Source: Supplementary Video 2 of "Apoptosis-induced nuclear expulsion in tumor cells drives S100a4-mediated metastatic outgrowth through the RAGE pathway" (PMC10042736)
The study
The authors ask what happens to the chromatin of dying tumour cells and whether it affects neighbouring live tumour cells. They treat cultured cancer cells with various cell death-inducing reagents and film them.

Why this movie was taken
It is part of the basic description of how 4T1 cells (a mouse mammary tumour line, here not knocked out for any gene) respond to Raptinal, a small molecule that induces cell death. Cells were serum-starved before and during imaging. Green is H2B-GFP, a tagged histone that marks chromatin; the grey image appears to be transmitted light, showing cell outlines. Single panel, 147 frames. The printed clock runs from 00:00 to 24:20, most likely hours:minutes, which gives about 10 min per frame; whether 00:00 is the moment of drug addition is not stated. Scale bar 20 µm.

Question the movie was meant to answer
What happens to the chromatin and to the shape of the cells over time under Raptinal, and how does this vary from cell to cell?

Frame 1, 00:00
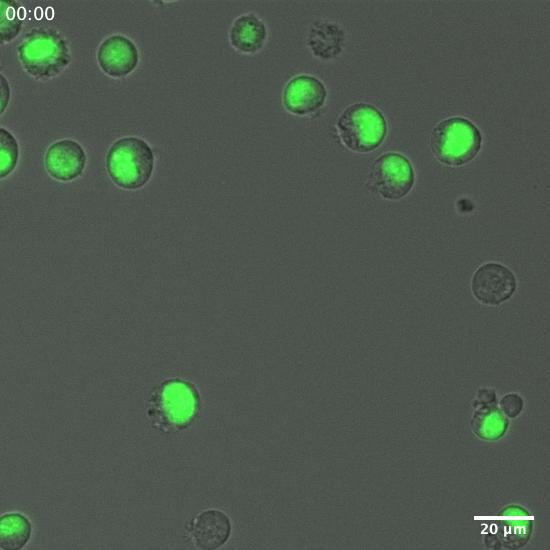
These are 4T1 mammary tumour cells whose chromatin carries H2B-GFP, a histone built into nucleosomes, so the signal follows DNA packaging and position. In a healthy cell, the nuclear envelope and lamina confine chromatin while an actomyosin cortex under the plasma membrane holds the cell's shape. In other work, Raptinal triggers rapid cytochrome c release from mitochondria, activating caspase-9 and then caspase-3. Caspases can then free the nuclease that cuts DNA, cleave lamins and activate ROCK1, which drives cortical contraction and blebbing. The experiment asks whether chromatin condenses, fragments, spreads or escapes, and whether every cell takes the same route.

At 00:00 the cells are already rounded, about 12–17 µm across and mostly separate, whereas well-attached 4T1 cells usually spread. Recent plating, serum starvation or early drug action could each explain this. Most labelled cells hold chromatin in one compact, often off-centre mass, with no obvious fragmentation, though saturated signal hides its texture. A few smaller cells show dimmer, more diffuse H2B-GFP that nearly fills the cell, so their nuclei may already be altered. Several cells have rough or blebbed margins, and one carries unlabelled, bleb-like bodies beside its chromatin. A few cells lack detectable H2B-GFP, perhaps through low expression or earlier death. The population therefore starts out mixed.

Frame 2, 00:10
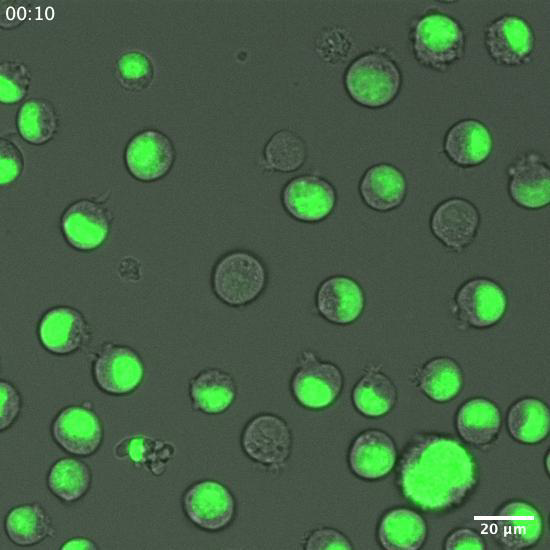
The view now holds about twice as many labelled cells, and almost none can be matched to its position ten minutes earlier. Focus and background brightness change at the same moment, and the paper's Padi4-knockout movie opens with the same jump, so a change of field or focus as filming began explains this best, though floating cells may also have settled; division could not. Rounding in both frames therefore need not be a Raptinal response, and the two frames cannot be read as changes within individual cells.

Most labelled cells keep H2B-GFP in one broad mass, often pressed to one side, so chromatin is probably still confined within the nucleus. In several, small protrusions or blebs cluster on the opposite side, over the cytoplasm, suggesting a polarised cortex with local actomyosin activity or weak membrane attachment. One cell is different: a small, bright chromatin piece sits among mostly unlabelled bodies, resembling late apoptotic fragmentation, but its onset was not seen. An unusually large cell, about 26 µm across, has bilobed chromatin and may be polyploid or binucleate, or two overlapping cells.

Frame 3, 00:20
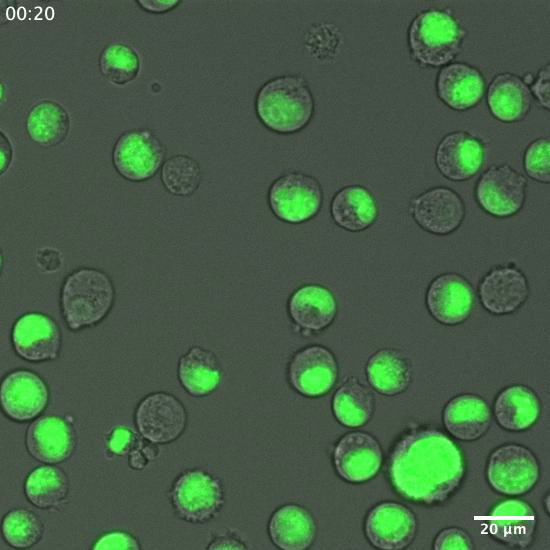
The cells are settling but still not held firmly, and their nuclei show no shared response to Raptinal yet. Many cells can now be matched, including the very large one and its neighbours, which moved only a few micrometres, while small debris and some unlabelled cells travelled much farther. Such uneven movement means individual drift, not just a stage shift.

In matched cells, H2B-GFP remains one broad mass against one side, without fragments or spread into the cytoplasm, so the nuclear boundary probably still holds. In some cells the mass faces a new direction, most simply because the loose cell has rolled. The surface projections are less stable: several cells that carried tufts or blebs opposite the chromatin now look smoother, while another shows small blebs there. This could be cortical remodelling, or rolling that hides and reveals them, so it is not clear evidence of caspase-driven blebbing. The already fragmented cell keeps its bright chromatin piece beside unlabelled bodies.

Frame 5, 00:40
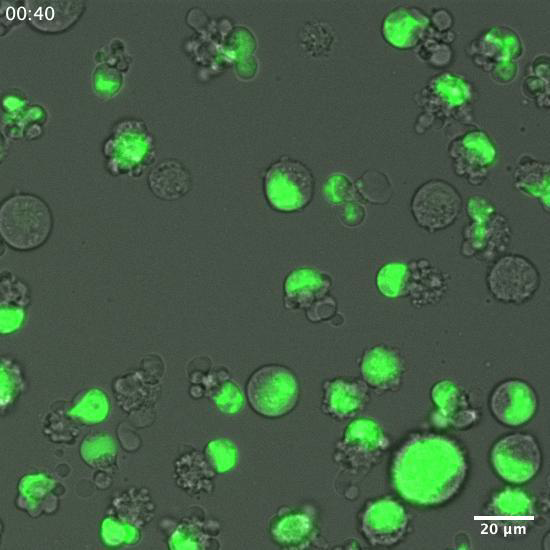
Many cells have now entered the execution phase of apoptosis, within 20 minutes and with fairly close timing. At 00:30 small blebs encircled many of them. By 00:40 several have pulled apart into a blebbed, granular, H2B-GFP-free cytoplasmic mass and a smoother, chromatin-filled body. Caspase-activated ROCK1 would produce such contraction, though caspases are not measured here.

The chromatin is forced to one end. In one cell it is a teardrop tapering toward the blebbed cytoplasm, as if squeezed through a constricting cortex, probably into a large bleb. Others hold two or more chromatin lobes, some dim and evenly filled, so nuclear confinement may be failing, though no marker shows the envelope.

What is probably the already fragmented cell now has a larger, dimmer chromatin body, suggesting swelling rather than further condensation. Timing still varies: the giant cell, several labelled neighbours and some unlabelled cells remain round, while another unlabelled cell blebbed and broke up.

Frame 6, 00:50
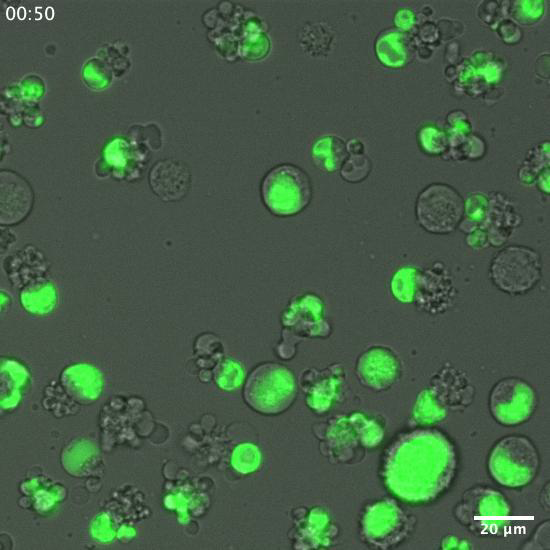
The dying cells are moving from contraction into reorganising chromatin inside their separated bodies. The teardrop has lost its tail: its chromatin now lies in a rounder, slightly larger body beside the blebbed cytoplasm, with H2B-GFP fading toward that side. The squeeze has probably eased after most of the chromatin passed into a large bleb, where it is spreading.

Other chromatin bodies have developed H2B-GFP-poor spaces bordered by bright crescents, bands or a ring. This resembles the peripheral condensation of apoptosis in other work, but local decompaction or rotation could contribute. A neighbouring body stays dim and evenly filled, so cells do not share one chromatin outcome.

More cells are joining: beside the giant cell, one has separated into a granular cytoplasmic mass and a tapered chromatin body, and another nearby has divided its chromatin into bright and dim lobes. The giant cell and several round neighbours, labelled and unlabelled, still resist break-up, showing that timing varies between cells under the same treatment.

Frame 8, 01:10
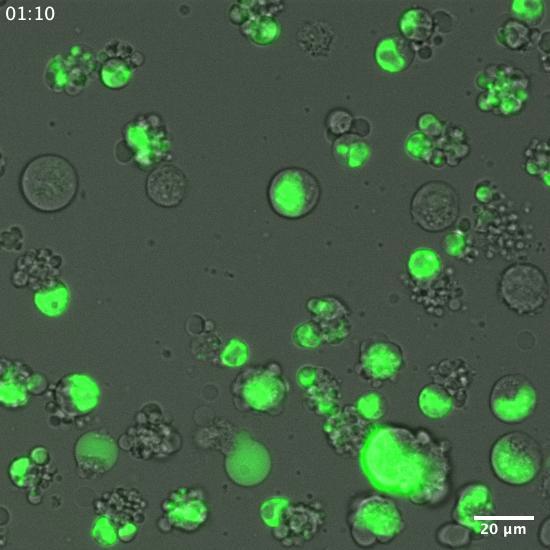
One dying cell has abruptly decompacted its chromatin. The compact H2B-GFP ring noted at 00:50 became, within ten minutes, a dim, evenly filled sphere with a neck toward its blebbed cytoplasm. By 01:10 the sphere is about 15 µm across, up from 10, or roughly threefold in volume if spherical. Condensation was therefore not this cell's endpoint. Water entry after loss of membrane or nuclear integrity, plus histone or DNA modification, could drive the swelling. Dilution would explain the dimming, although loss of H2B-GFP is possible. The neighbouring dim body has stayed much the same, so this state can persist.

The giant cell has now entered execution: by 01:00 its chromatin had shifted to one side with blebs opposite, and the blebs then enlarged. Two round neighbours went from small surface blebs to fewer, larger ones, so great size and late onset did not protect them. Other chromatin bodies remain compact, and several round cells, labelled and unlabelled, still hold out.

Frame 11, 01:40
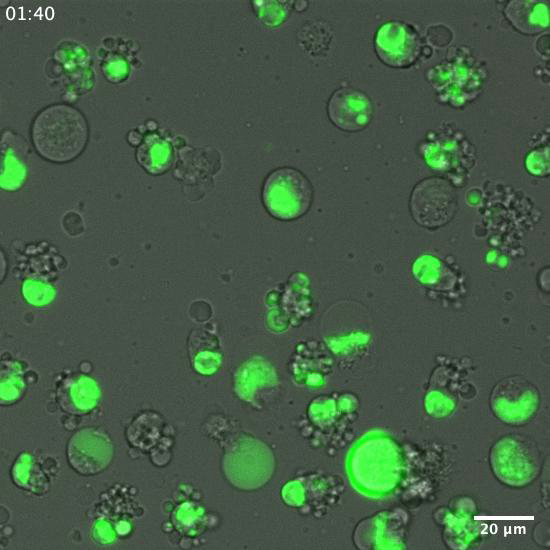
Some dying cells now round up or balloon instead of breaking into ever smaller bodies. The two late-blebbing neighbours of the giant cell show this best: by 01:20 their blebs had become broad and smooth, with chromatin pushed aside. By 01:40 one is a faint, nearly empty balloon with ragged chromatin packed at one end, and the other's H2B-GFP is dimmer and spreading in a frayed crescent. Cortical detachment, water entry and loss of cytoplasmic contents probably drive this, suggesting progression toward lysis, although no dye reports membrane permeability.

Elsewhere, two clusters of lobes became single, rounder bodies by 01:20–01:30, so some bodies I called separated were probably still connected, and rounded together as contraction eased. The giant cell has gathered its chromatin into one large sphere beside granular cytoplasm. The dim sphere keeps swelling, from about 15 to 17 µm, more slowly than at first. One unlabelled cell blebbed and collapsed, while several round cells still resist.

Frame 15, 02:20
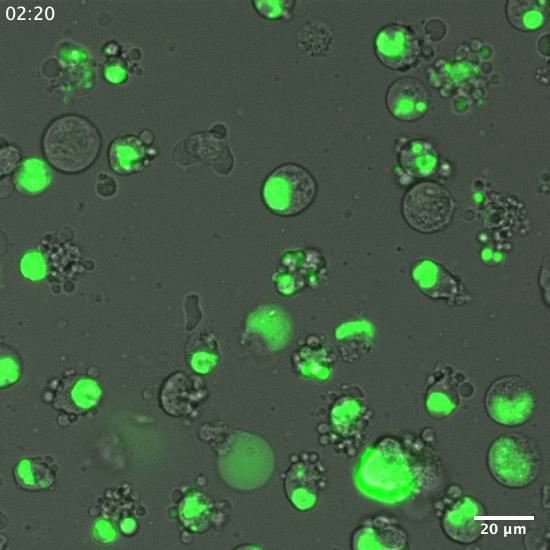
One cell has probably lost containment of its chromatin. At 01:40 it was round, sharply bounded and almost filled with dim H2B-GFP. By 01:50 it had become a borderless haze beside a granular remnant that stayed in focus until 02:00. Rupture of the plasma membrane, after chromatin had already spread through the cell, is the likeliest cause, although a swollen bubble lifted above the focal plane could look similar. The haze persists for 30 minutes, whereas free histone should diffuse away quickly, so it is probably loosened chromatin. From 02:10 the remnant blurs too and drifts, so the fainter cloud at 02:20 also reflects the cell floating out of focus.

Losing the outer boundary need not release chromatin: the faint balloon has largely disappeared, yet its chromatin stays a compact crescent against granular cytoplasm. Its neighbour's frayed crescent has spread into a smoother dome. The large dim sphere is still swelling, though more slowly, from about 17 to 18 µm, intact with its neck.

Elsewhere, several blebbed cells keep rounding up, including one whose ragged chromatin gathered into a single mass. The giant cell's chromatin margin is now irregular beside larger blebs. Several round cells still resist.

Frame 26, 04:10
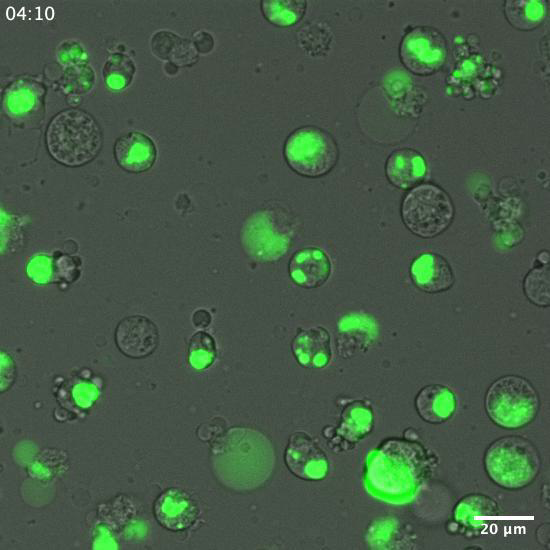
Two processes now dominate: some blebbed cells recover a single rounded outline, while others swell toward lysis. The clustered-bleb cell below the freely rolling round cell shows the first. Its lobes merge into one smooth sphere by 03:50, yet four or five compact chromatin pieces stay apart inside. Its nucleus has therefore fragmented without the cell dividing into separate bodies. Loss of actomyosin contraction would let connected blebs flow back together, possibly because ATP is running out; this is not evidence of survival. An unlabelled cell re-rounds too.

Re-rounding can be temporary. A neighbour that was smooth with chromatin spots at 03:30 is, by 03:50, a pale balloon with dim chromatin and granular remnants at its edge. This fits abrupt water entry. Elsewhere, compact chromatin turns diffuse, and one cell forms two dim H2B-GFP-filled bubbles. The large dim sphere reaches about 20 µm.

The hazy cell drifts across the field as a unit with its blurred remnant, so its chromatin is either cohesive or still loosely enclosed.

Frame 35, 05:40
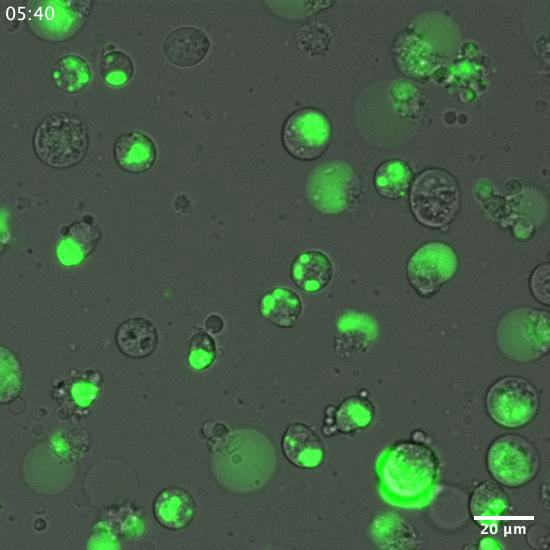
Chromatin is decompacting in one cell after another, and one cell now shows the order of steps. This rounded cell, beside the large unlabelled one, bulged by 04:20, and by 04:40 its compact chromatin was bent toward a clear bleb almost free of H2B-GFP. By 05:00 chromatin lay in the bulge, and it then spread into a smooth, dimmer dome. The bulge therefore came before chromatin entry, probably where the cortex failed; fluid flow, chromatin swelling or both could then drive chromatin in.

Two other smooth, round cells with compact chromatin became dim, H2B-GFP-filled balloons beside granular cytoplasm within about 20 minutes. A smooth outline therefore offers no protection.

Cells with fragmented nuclei behave differently: three keep separate compact pieces, and blebbed cells, labelled and unlabelled, continue merging into spheres. The large dim sphere has plateaued at about 21 µm. Two dim bubbles have been replaced by one larger bubble, most simply by fusion. The large unlabelled cell is now less round with a small bleb, possibly starting execution.

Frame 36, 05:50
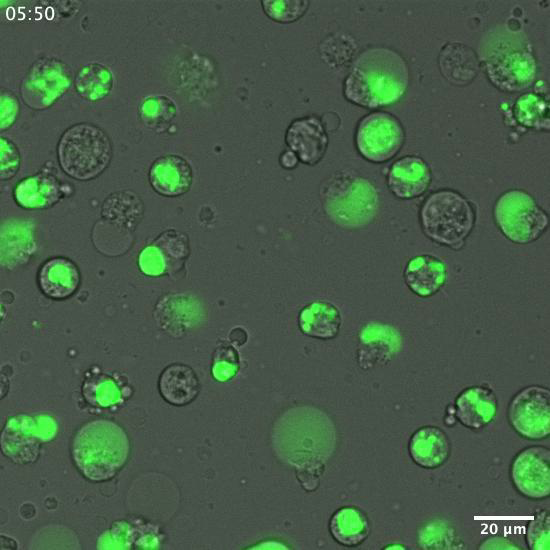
The death process itself changes little over these ten minutes; instead the dish appears to be disturbed. All settled cells and debris shift together by about 8 µm, while loose cells travel farther in different directions and others enter. A jolt of the stage or medium would explain this, and it shows how weakly the dying cells are held. Unfamiliar shapes here mostly belong to newcomers, not to sudden change.

The large dim sphere is the most informative. It has moved about 17 µm relative to settled cells and turned, carrying its granular cytoplasm to the opposite side, yet stays about 20 µm across with an even H2B-GFP signal. Its expanded chromatin compartment is therefore still physically tied to the old cell body, and its swelling forces are probably near balance.

The frayed-edged dome of chromatin beside granular remnants also keeps its curved shape, suggesting cohesive rather than freely diffusing chromatin. Fragmented nuclei remain in separate pieces, rearranged no more than rolling would explain. The large unlabelled cell keeps one small bleb, with no clear advance into execution. The giant cell is gone from its place, without visible debris, so it was probably carried away rather than lysed, and its fate can no longer be followed with certainty.

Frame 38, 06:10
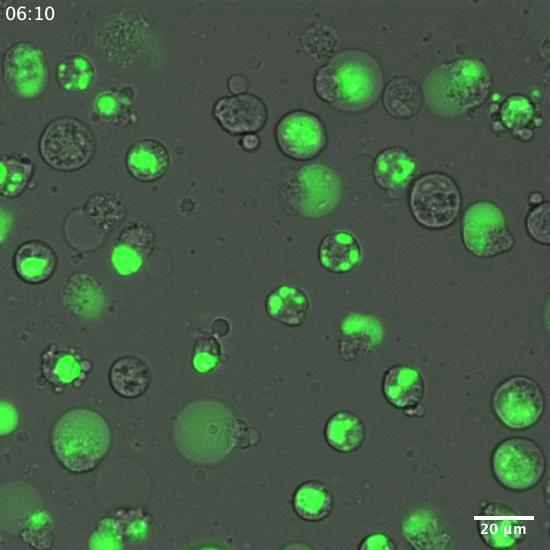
Lysis is now spreading to more cells, and the cytoplasm can fail while chromatin stays compact. By 06:00 the cell beside the large unlabelled one had lost its sharp, dark margin; by 06:10 it bore faint, H2B-GFP-free bubbles while its chromatin looked looser and less sharply bounded. This suggests that the plasma membrane is lifting off or becoming leaky as water enters and soluble contents are lost, although no dye tests permeability.

A second cell, already split into a chromatin body and lobed cytoplasm, changed within ten minutes: its cytoplasm became pale and granular beside an empty bubble. Its chromatin stayed bright and compact, enlarging slightly at most, so lysis need not decompact chromatin immediately.

Separately, a cell with merging blebs is rounding up with several chromatin pieces inside. The large unlabelled cell is smooth again, so its earlier bleb did not mark committed execution; it retracted or rolled from view. The large dim sphere turned again but remains about 21 µm across.

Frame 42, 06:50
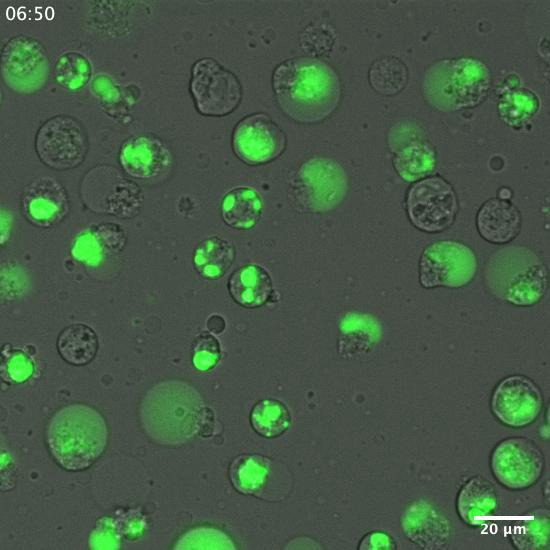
Chromatin is now escaping into a bubble that formed before it arrived. In the lysing cell beside the large unlabelled one, a bubble free of H2B-GFP at 06:10 was faintly filled by 06:30, with a brighter tongue of signal at its neck, and brightened through 06:50 as the compact pieces in the cell body became less distinct. This supports the order bubble first, chromatin second. The tongue suggests decompacting chromatin passing through a local breach, though released histone could contribute. The bubble's membrane still retains it.

Three more cells are starting lysis. One round cell with compact chromatin inflated an empty bubble nearly its own size between 06:40 and 06:50; a second gained a smaller bubble over 06:40–06:50; a third lost its dark margin in the last ten minutes. Their chromatin remains largely condensed, so membrane failure again comes first, probably through abrupt water entry.

Cells with fragmented nuclei keep separate pieces, and the large dim sphere stays about 21 µm.

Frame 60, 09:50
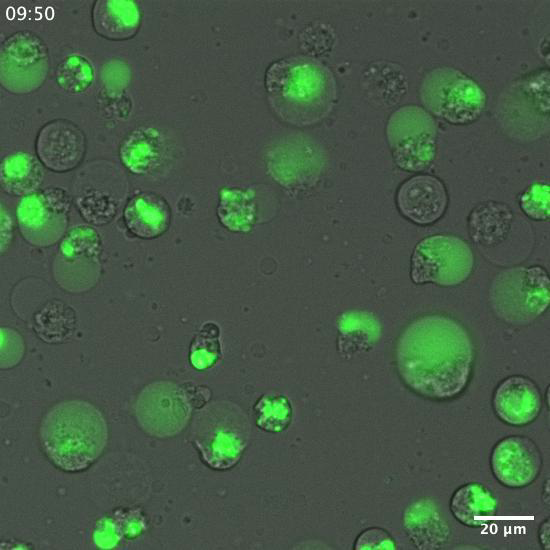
Lysis has become the common endpoint, and cells with fragmented nuclei now reach it too. One such cell lost its sharp margin and formed an almost H2B-GFP-free bubble by 07:50. By 08:50 the bubble carried dim H2B-GFP, while the pieces lost their round edges. A second followed around 08:50. Water entry and membrane lifting therefore probably come first, with the pieces then loosening into a shared space.

Containment can also fail later. The chromatin dome beside the granular remnant stays smooth-edged until 08:30, then by 08:50 spreads into a lopsided, borderless haze while the remnant stays in focus. Rupture of whatever enclosed it is the simplest reading, though the dome could have tilted upward.

Filling is slower than bubble formation. Beside one compact chromatin mass, a faint bubble brightened and enlarged over three hours while the mass stayed bright, suggesting gradual decompaction or histone release.

Three unlabelled cells also became granular, and two formed bubbles without signal, so lysis does not require the tag and bubble signal most likely reflects each cell's own H2B-GFP. The large dim sphere shrank from about 20 to 18 µm after 08:50, perhaps through leakage. Some round cells, labelled and unlabelled, still keep sharp margins.

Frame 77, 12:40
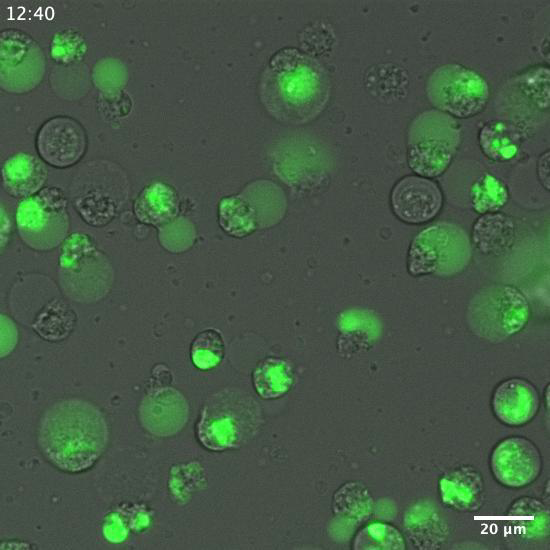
The dying cells are passing chromatin from condensed reservoirs into lytic bubbles, and one cell now shows both sides of that transfer. Its faint bubble at 09:50 filled by about 10:50 and then enlarged and brightened, while its bright chromatin pieces dimmed. This reciprocal change favours decompaction and outflow over a bubble revealed by rolling, though released histone could still contribute.

Three more cells follow the same order. Two with fragmented nuclei and one with compact chromatin lost their sharp margins by about 11:20. Dim bubbles then appeared, and the compact-chromatin cell's bubble became strongly labelled between 12:10 and 12:40. A third fragmented cell bore nearly H2B-GFP-free bubbles by 12:10.

The large dim sphere has shrunk further, from about 18 to 16 µm, while its H2B-GFP became more concentrated and its total changed little, so water and small solutes probably leak out faster than chromatin. The hugest balloon became a broad haze after 11:50 while moving, which fits defocus as well as rupture. One blebbed cell re-rounded; several sharp-edged cells, labelled and unlabelled, still hold out.

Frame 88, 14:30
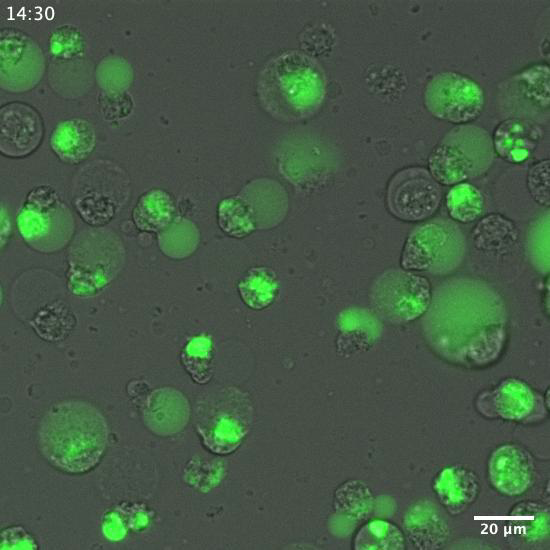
The last sharp-edged cells are starting to fail, after holding out for many hours, and the cell boundary again gives way before chromatin disperses. The small cell with a compact chromatin cap kept its dark margin until 13:00. By 13:20 bubbles without H2B-GFP flanked its cytoplasm, which then became ragged, while its chromatin stayed bright and compact with only a slightly frayed edge by 14:10. Water entry through a failing membrane probably comes first, with chromatin loosening lagging by an hour or more.

One round labelled cell put out two clear blebs on opposite sides by 13:50 and kept them, probably where membrane detached from the cortex. Its neighbour's margin has become less sharp and more granular, suggesting early lysis.

A balloon about 29 µm across, with granular remnants, has come into focus near the earlier haze. If it is the same cell, that haze was defocus, not rupture. Filled bubbles mostly persist and roll with their remnants, so they remain attached.

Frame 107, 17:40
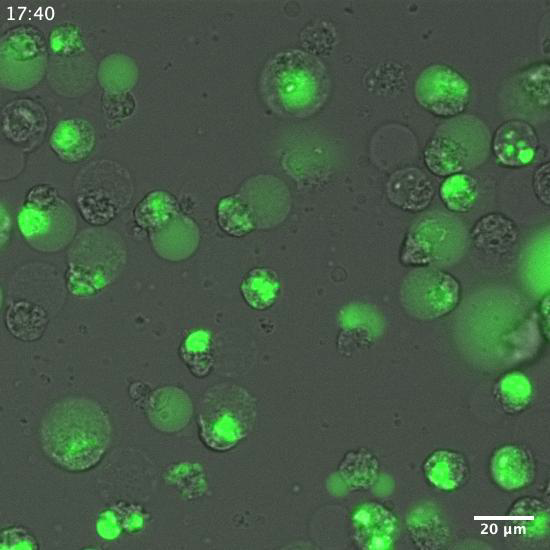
The remaining sharp-edged cells are now lysing one after another, labelled or not. An unlabelled cell loses its dark margin around 15:00–15:30 as a clear bubble grows beside it; its body becomes granular and shrinks from about 18 to 15 µm. A second unlabelled cell follows around 16:40. The labelled cell with a chromatin cap stays sharp-edged until 16:50; by 17:10 its edge has gone and a faint, H2B-GFP-free bubble lies alongside, and by 17:30 it shows granular contents and several bright chromatin lobes. Loss of soluble cytoplasm through a leaking membrane probably explains both the fading edge and the shrinkage.

The two-blebbed cell's blebs turned pale by 15:00 and were nearly invisible by 16:00, so they were a prelude to lysis, not lasting structures. Its chromatin became a smoother, brighter cap instead of spreading at once, though rolling could exaggerate this.

One filled bubble enlarged from about 13 to 15 µm while its total H2B-GFP stayed constant, so it swelled without receiving more chromatin. The borderless chromatin haze beside its granular remnant lost about a fifth of its signal, whereas a large sealed balloon lost almost none, so unenclosed chromatin or histone is probably dispersing. The giant balloon blurred abruptly after 17:10 as it moved, most simply defocus. Most other lysed cells held their state.

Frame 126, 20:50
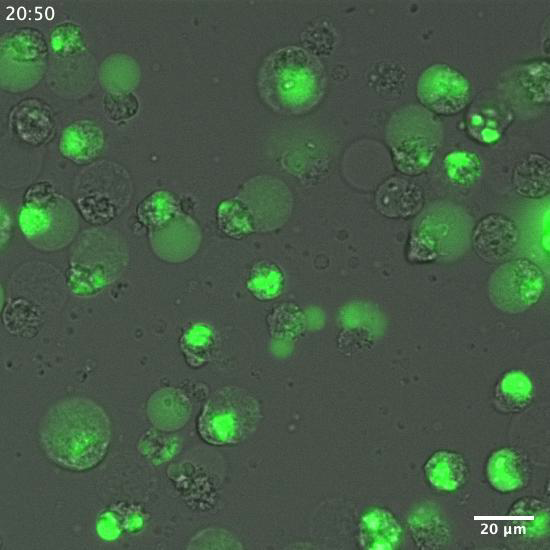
The population is now close to its end state: most cells have already lysed, and their sealed bubbles keep nearly all their H2B-GFP over these three hours. One cell carrying two small H2B-GFP-filled bubbles drifts more than 50 µm and turns, yet keeps both, as does a rotating larger balloon. The bubbles are therefore attached and closed well enough to hold their contents, probably cohesive chromatin and large proteins, while small solutes have equilibrated.

Chromatin without a visible enclosing edge behaves differently. The haze beside its granular remnant loses about 30% of its signal, and the frayed crescent that lost its balloon early spreads, fading by more than a tenth. Slow dispersal into the medium is the simplest explanation, since sealed balloons under the same light hardly fade; movement out of focus could add to it.

The late holdouts are still failing. A labelled cell with a fragmented nucleus keeps its dark margin and separate round chromatin pieces until about 20:40, then has a pale, ill-defined edge by 20:50. Its pieces stay compact, as expected if membrane failure comes before chromatin loosening.

The giant balloon drifts out of the field, so its fate is unknown.

